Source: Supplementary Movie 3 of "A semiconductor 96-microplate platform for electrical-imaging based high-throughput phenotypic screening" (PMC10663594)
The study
The authors build a 96-well plate with 64 × 64 electrodes (25 µm pitch) under each well and image live, unlabelled cells by electrical impedance in an incubator.

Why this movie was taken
To follow A549 human lung adenocarcinoma cells before and after compounds. Cells are seeded at 0 h; compounds are added at 27 h. These are impedance maps, not light microscopy. Red: vertical field 250 Hz (barrier); green: vertical field 16 kHz (flatness); blue: inverse of lateral field 16 kHz (detachment). Yellow regions at well edges are spilled plate epoxy. Layout: rows A–H, columns 1–12, triplicates. A–B: media (two groups), DMSO, cyclophosphamide (1, 10 µM), cytochalasin D (0.2, 1, 2 µM). C–E, left to right: alisertib, gefitinib, vinblastine, anisomycin. F–H: paclitaxel, decitabine, bosutinib, dexamethasone. These eight have three doses each. Printed clock 0 to 71.96 h; scale bar 500 µm. The cell type comes from the caption and file order; it is not printed.

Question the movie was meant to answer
How do the impedance signals of the cells change over time under each compound and dose, compared with media and DMSO wells?

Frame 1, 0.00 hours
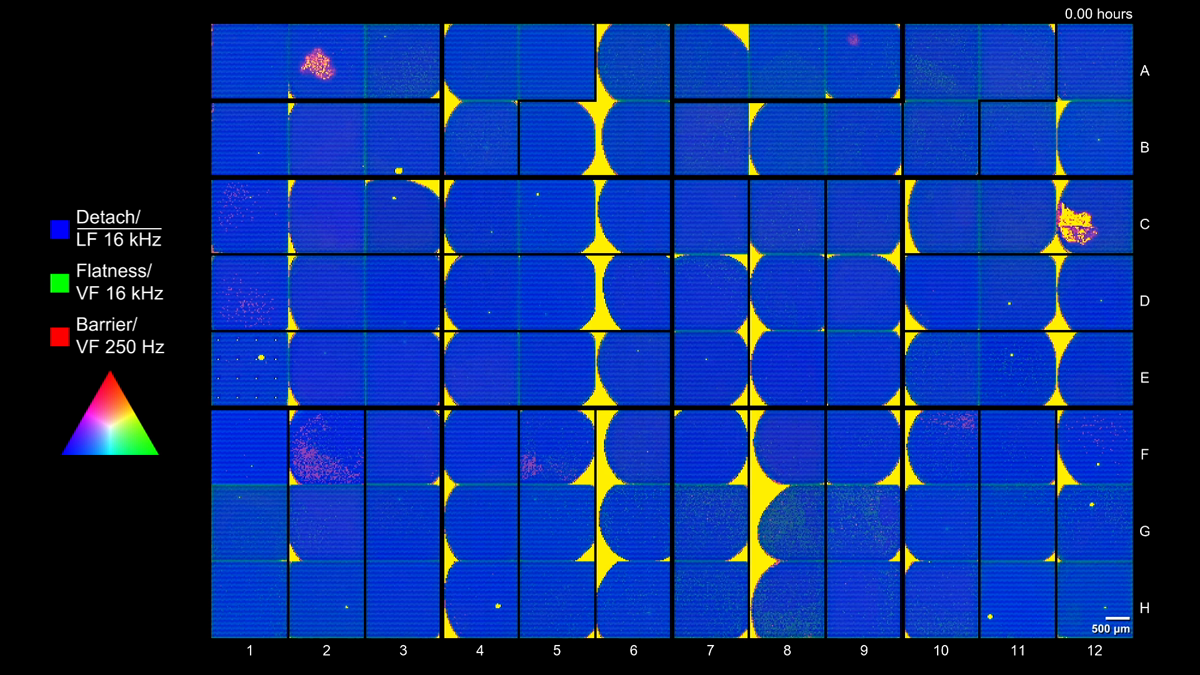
A549 cells, an epithelial line from human lung adenocarcinoma, have just been seeded and have not yet built a layer. The detachment signal dominates almost every well, with little barrier or flatness signal, as expected of bare electrodes with cells still suspended or barely touching the surface.

As A549 cells normally settle, integrins bind the substrate, actin spreads the cell body, and division fills the gaps. Their membranes block low-frequency current, forcing it beneath and between cells, so the 250 Hz barrier signal reports the tightness of adhesion and cell-cell contacts. At 16 kHz more current couples through the membranes, and the vertical field reports flatness; the lateral field senses coverage, so its inverse marks detachment.

From 27 h, the compounds will challenge different supports of this layer: actin (cytochalasin D), microtubules and mitosis (paclitaxel, vinblastine, alisertib), kinase signalling (gefitinib, bosutinib), translation (anisomycin), DNA integrity or methylation (cyclophosphamide, decitabine) and glucocorticoid signalling (dexamethasone).

The sparse barrier speckles in C1, D1 and F2 could be early cell contacts, but their patchiness favours local surface or wetting differences. The intense patches in A2 and C12 are probably bubbles or debris. None can be a drug response, since no compound has been added.

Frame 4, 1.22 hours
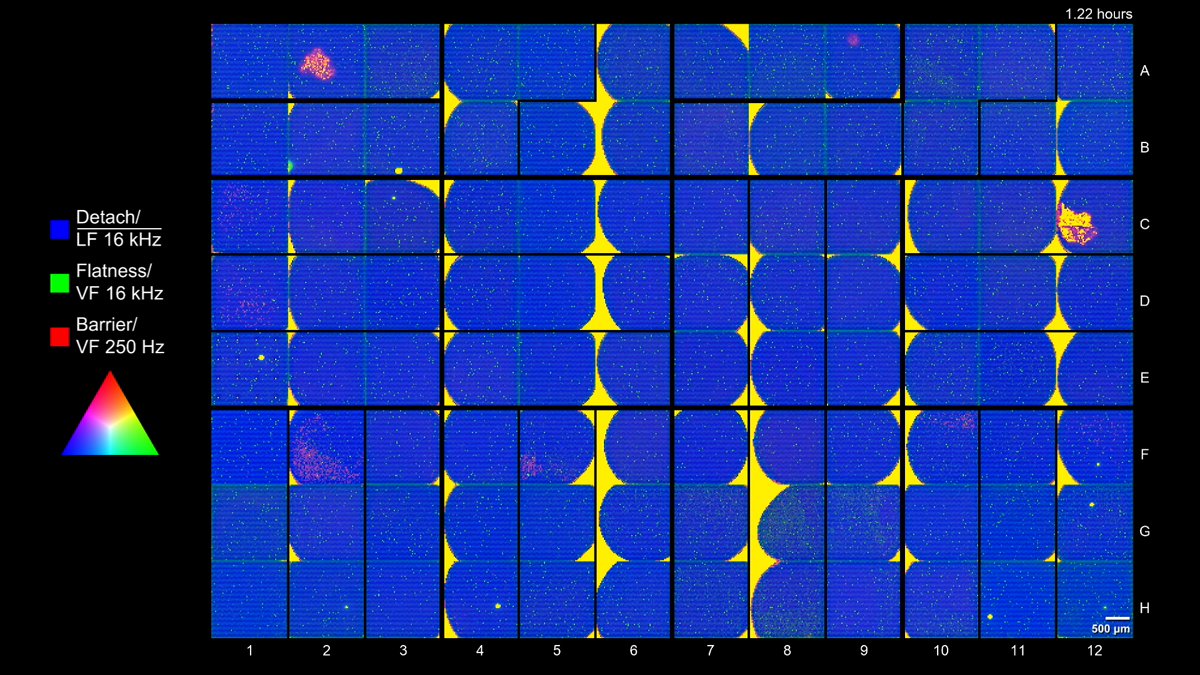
A549 cells are now reaching the electrodes and making their first contacts, as scattered single-electrode flatness points appear in nearly every well. They are absent at 0.97 h and widespread at 1.22 h. This sudden, plate-wide arrival fits gravity settling, which typically takes minutes, better than slow spreading. With a 25 µm pitch, each point is probably one cell or a small clump perturbing the 16 kHz field. So soon after landing, it likely reports a cell body close to the electrode more than a truly flattened cell.

The barrier signal does not rise with these points: isolated cells have no neighbours to seal against, and low-frequency current still escapes around them. It did rise slightly and plate-wide before them, between 0 and 0.97 h, so that step and the well-to-well differences it left probably come from wetting, warming or the electrodes themselves. Detachment still dominates because most of the surface is bare. Integrin engagement and actin-driven spreading are probably only starting.

The speckles in C1, D1 and F2 have stayed in place since before cells registered, so the surface or wetting explanation now looks stronger than early cell contacts.

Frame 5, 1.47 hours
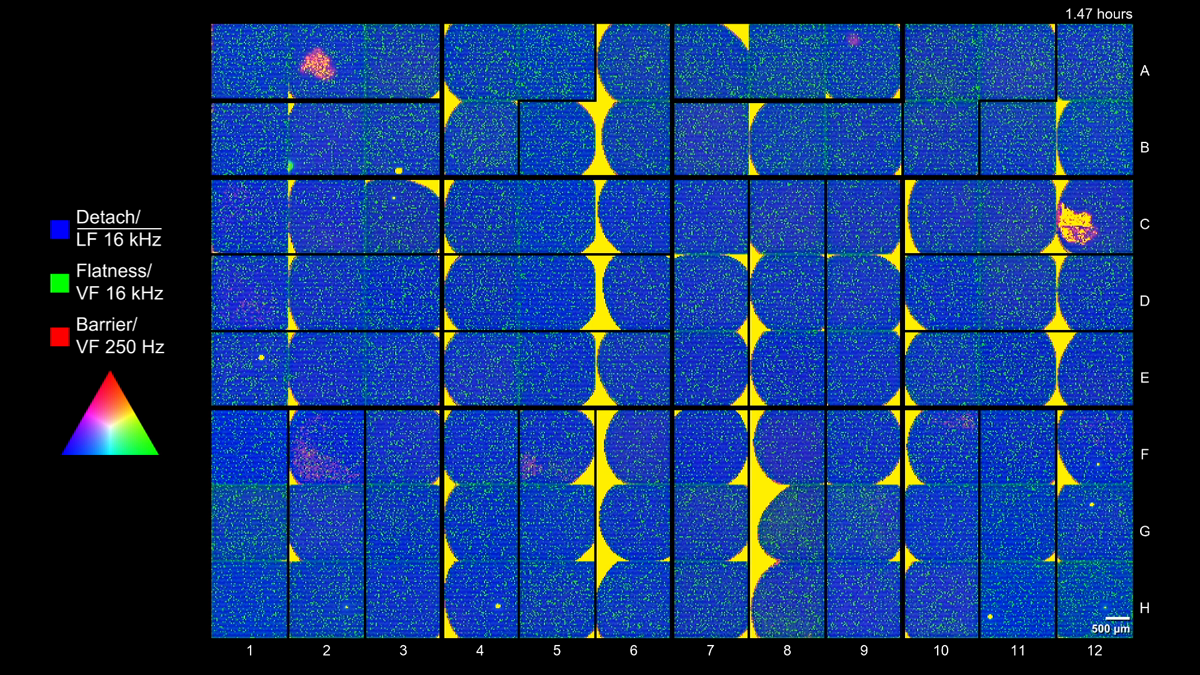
A549 cells are now engaging far more of the electrode surface: flatness points have multiplied several-fold in nearly every well within 15 minutes. Most remain single electrodes or short clusters, so this is probably more cells coming into close contact rather than each one spreading widely. Close apposition, and perhaps the first integrin bonds, would bring membrane near enough to impede the 16 kHz field.

My earlier preference for gravity settling needs tempering: cells seeded at 0 h should have landed well before 1.22 h, so the points may mark attachment, unless the cells were actually added shortly before that frame. These maps cannot separate the two.

The barrier signal shows no matching rise and detachment still dominates, as expected before cells seal against the substrate and one another. The barrier speckles in C1, D1 and F2 hold their level while cells accumulate around them. A pattern that neither grows nor moves as cells arrive again fits the surface or electrodes and argues against cell junctions.

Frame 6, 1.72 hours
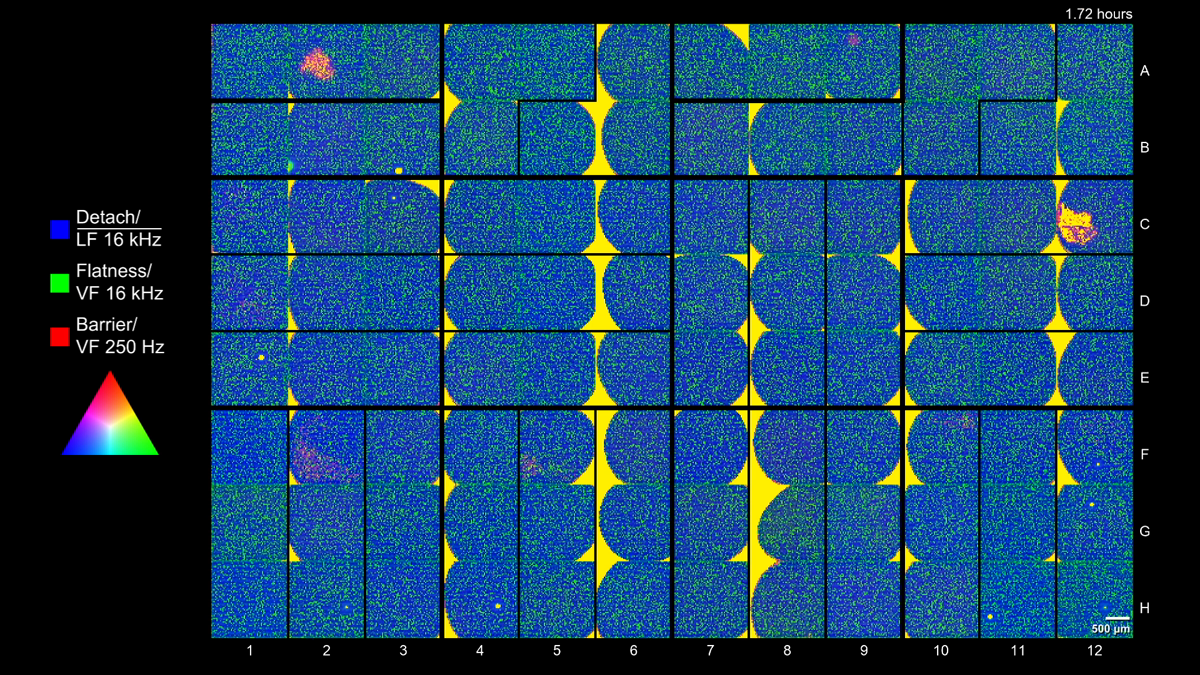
A549 cells are tightening and probably widening their grip on the electrodes. Flatness points have become denser and brighter in nearly every well, and many now join into short chains and clusters. A steady rise across three readings fits progressive adhesion better than cells simply landing. Integrins are probably clustering while Arp2/3-driven actin pushes out the cell margin, bringing more membrane close to the surface; in other epithelial cells this takes tens of minutes to a few hours. The chains could be single cells reaching a second electrode or neighbours attaching side by side, and these maps cannot tell which.

The barrier signal still shows no general rise, so cells hold the surface without sealing it, and detachment persists between them. Wells differ modestly, with B1 denser than B2 for instance, probably from uneven seeding or attachment. Such differences precede any compound, so each well's own baseline will matter at 27 h.

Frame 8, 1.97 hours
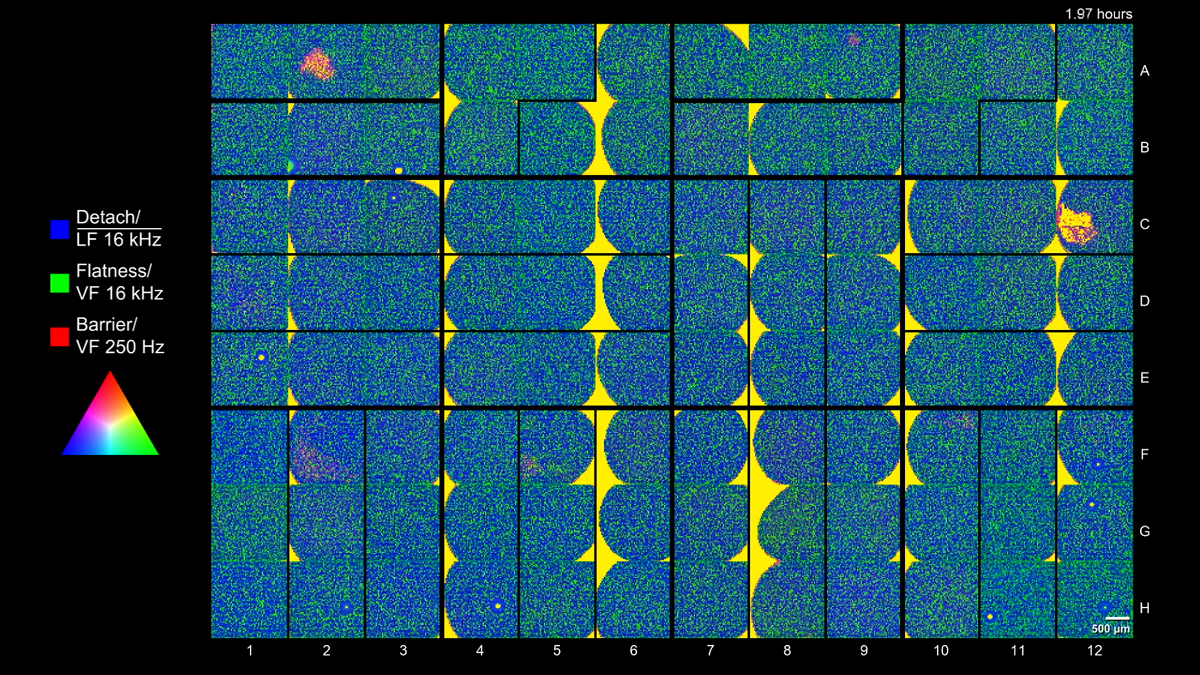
A549 cells are still extending their contact with the electrodes, but more gradually than in the burst between 1.22 and 1.72 h. Flatness points are modestly denser and link into more short, winding chains, with less strongly detached surface between them. Sparser wells such as C2 gain visibly, so some of the earlier well-to-well difference was probably timing of attachment as well as cell number.

The slower gain would fit a population that has mostly landed and is now spreading: actin polymerisation pushes thin margins outward while new integrin adhesions hold them down, bringing more membrane near each electrode. Late attachers could add to it, and single cells are not resolved well enough to separate the two.

The barrier signal still does not rise across the plate. Cells probably remain too loosely apposed, with too many gaps, to force low-frequency current through narrow clefts. The local barrier patches in F2 and D1 stay at the same level while flatness climbs around them, so neither tracks the general attachment.

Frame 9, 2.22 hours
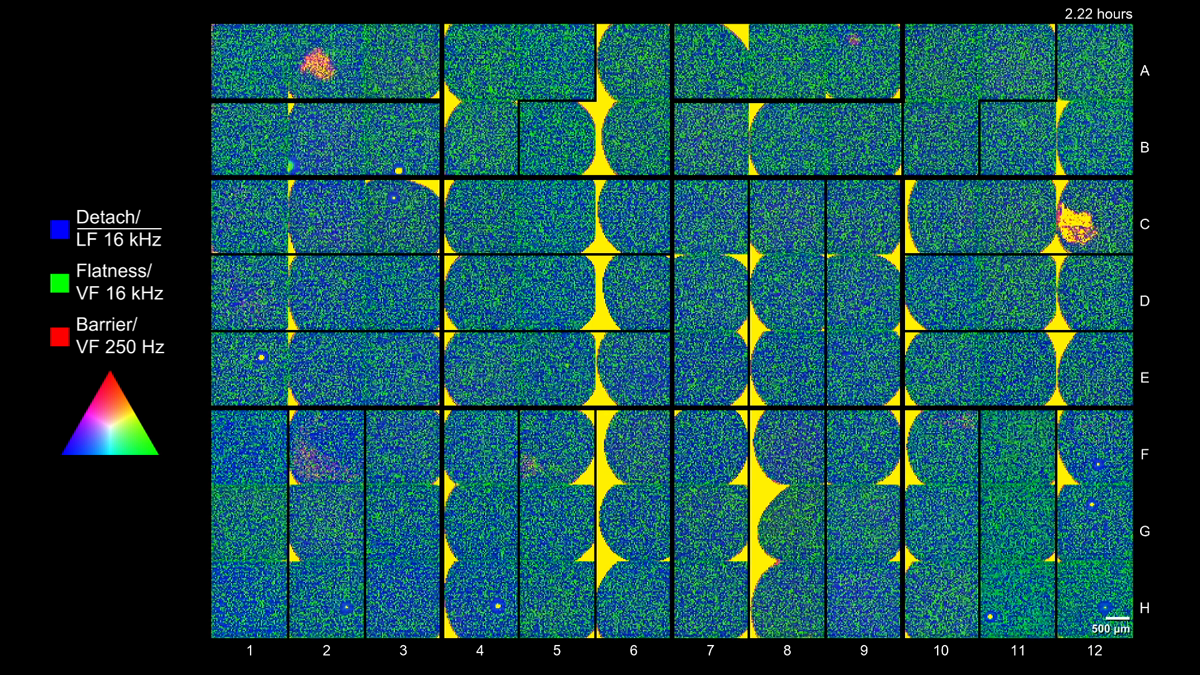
A549 cells continue to consolidate their attachment at a slow pace. Flatness gains are small and spread across the plate, and strongly detached surface recedes a little further between the short chains of contacts, most evidently in sparser wells such as D2 and E2 and in F11 and G11. With no new burst of contacts, the change fits existing cells gradually flattening as actin-driven margins advance and adhesions mature, although late attachers could contribute.

The space between contacts in F11 and G11 now shows a more even, intermediate signal. Thin cell margins probably partly cover those electrodes, but a well-wide baseline drift would look similar.

Barrier remains low across the plate, so attachment is still running ahead of sealing. A549 cells form only a modest barrier even when confluent in other work, so this signal should lag well behind coverage. The F2 patch keeps its place and shape while flatness rises around it, again favouring a local surface cause over cell junctions.

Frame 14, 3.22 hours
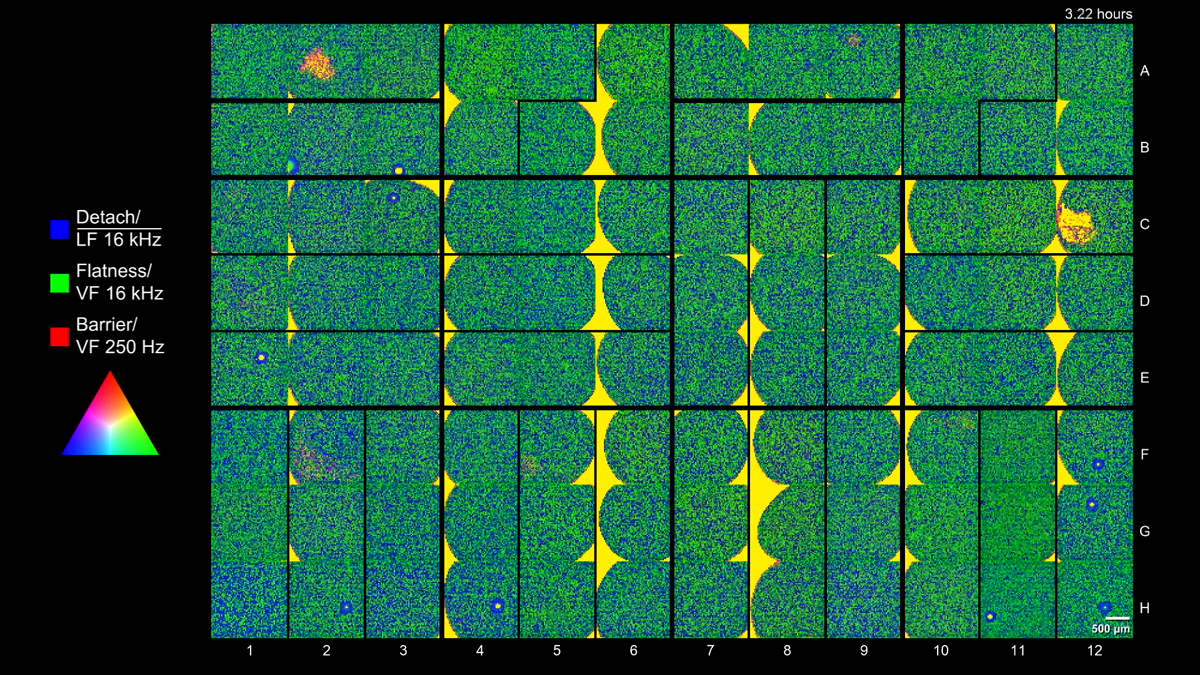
A549 cells are covering the surface between their first contacts, so this hour looks more like spreading than new landing. The detachment signal falls in the gaps of nearly every well, giving way to an intermediate flatness signal, with clear change by 2.72 h and a gentler rise afterwards. Thin lamellipodia, pushed out by branched actin and held by young integrin adhesions, probably now overlap electrodes that the rounded bodies missed.

Small spots in C3, F12, G12 and H12 keep strongly detached halos while their surroundings change. This argues against a purely uniform baseline drift, although debris, bubbles or faulty electrodes there could behave differently. Gains are uneven: A4 and A6 brighten abruptly at 2.97 h, and F11 and G11 become unusually uniform, so some well-specific drift may add to spreading. H1 lags.

Barrier still shows no plate-wide rise, so wider coverage has not yet produced tight clefts beneath or between the cells.

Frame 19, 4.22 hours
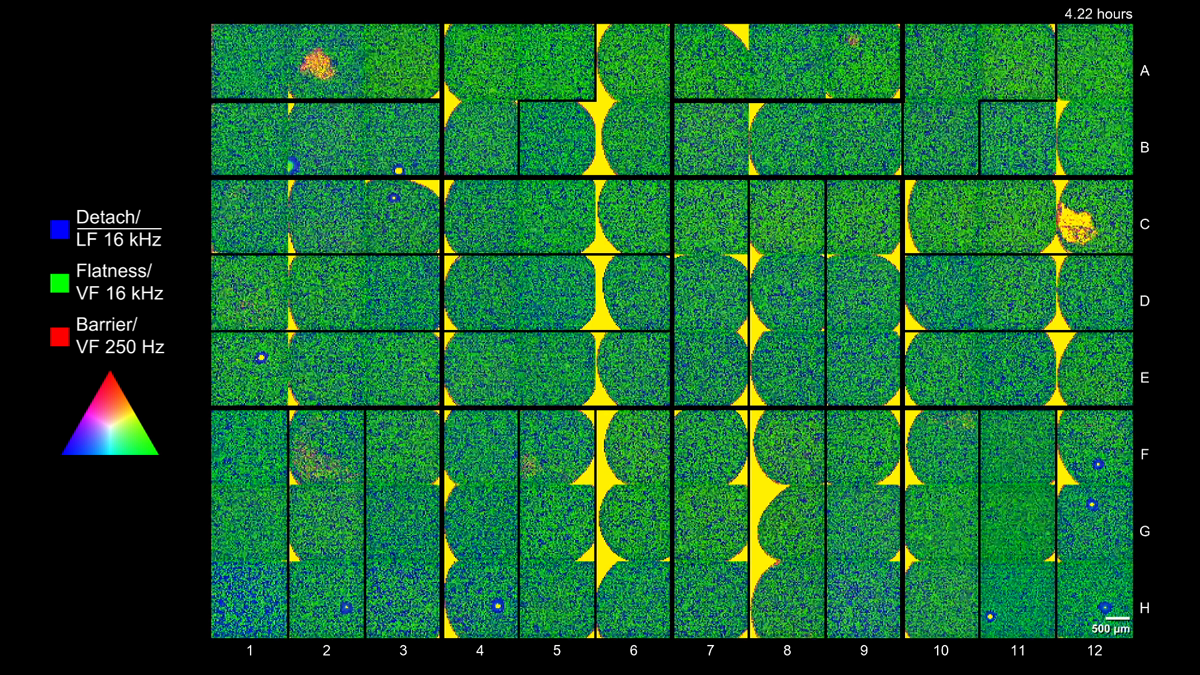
A549 cells are still flattening onto the electrodes over this hour, with no new burst of contacts. Flatness rises modestly in most wells and detached gaps shrink further. This gradual part fits a later phase of spreading, in which margins slow as adhesions mature and actomyosin tension begins to balance protrusion, though the maps do not show those structures.

Not all of the gain is cellular. A growing set of wells brightens abruptly, each across the whole well within about 15 minutes and each at its own time: C10, C9 and D1 by 3.47 h, A12 by 3.72 h, A3 and C5 by 3.97 h, D2 and F9 by 4.22 h. Thousands of cells are unlikely to spread in such synchrony within one well while its neighbours wait. A local shift in medium, temperature or electrode baseline is more plausible, so the largest gains here are a poor measure of spreading.

H1 gains little and keeps strongly detached gaps, probably because fewer cells attached. Barrier still shows no plate-wide rise. Tight clefts beneath or between cells have therefore not yet become general, despite wider coverage.

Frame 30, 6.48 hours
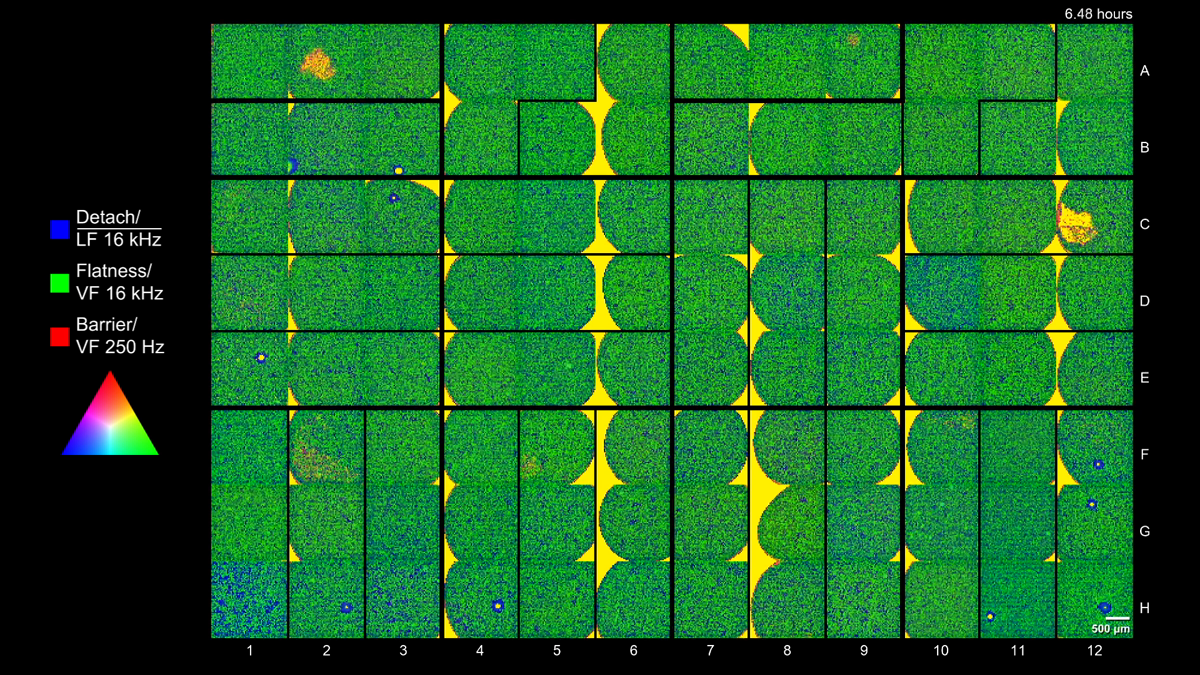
A549 cells are nearing full surface coverage: across most wells, strongly detached gaps shrink to isolated electrodes while flatness evens out between the original contacts. Most of this gain is in place by about 5.7 h and little is added afterwards, so the population is probably leaving the fast-spreading phase. Protrusion would slow as margins meet neighbours and adhesions come under actomyosin tension. Division could add little so soon, since A549 cells double in roughly a day in other work.

The abrupt whole-well gains keep passing across the plate, for instance B11 near 4.5 h, B4 near 5.7 h, B5 near 6 h and D11 by 6.5 h, so part of the rise remains a baseline shift rather than spreading. D10 and D8 look more detached than their neighbours at 6.48 h only because they have not yet made this step; their own signals hold steady from 5.5 h, so cells there are not letting go.

H1 still keeps wide detached gaps, which supports fewer attached cells there over a mere delay. No plate-wide barrier rise accompanies coverage, so general sealing still lags it.

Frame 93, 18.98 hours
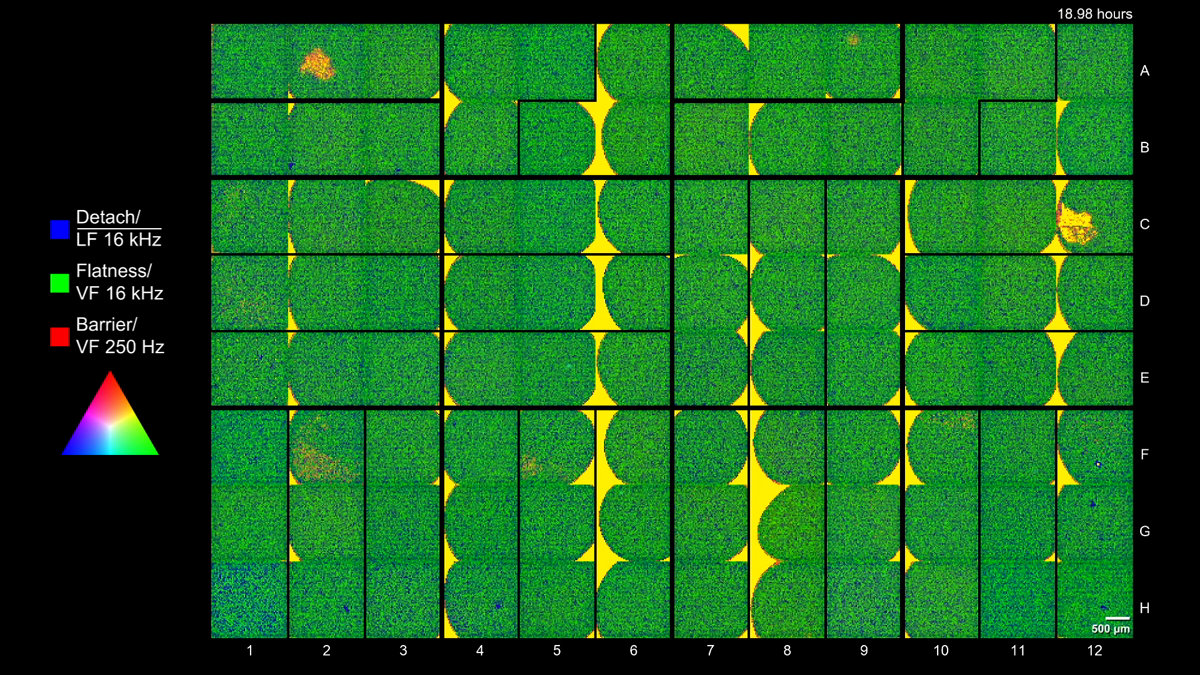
A549 cells end these 12.5 hours as a more uniform layer, but they do not get there steadily. Average flatness peaks at about 6.5 h, slips in most wells until about 9 to 10 h while the detachment signal recovers slightly, then climbs back by about 15 to 19 h. The dip is shallow and plate-wide. Newly spread cells may retract a little as tension builds, or the early whole-well gains may simply be relaxing; the maps cannot tell which.

The later climb is better evidence of biology, because bright points soften and isolated detached electrodes disappear together. Spread cells are probably crawling into gaps while rounded bodies lower and adhesions remodel. Division may now contribute, since the interval spans about half an A549 doubling time in other work.

H1 supports this: its detached electrodes fall from about half to a fifth, though it still lags, so fewer cells and delay probably both apply. D10 makes its whole-well gain at about 9.2 h. The haloed spots shrink or vanish, as in C3, E1 and H11, which favours dissolving bubbles over faulty electrodes. Barrier stays flat, so strong sealing has not become general.

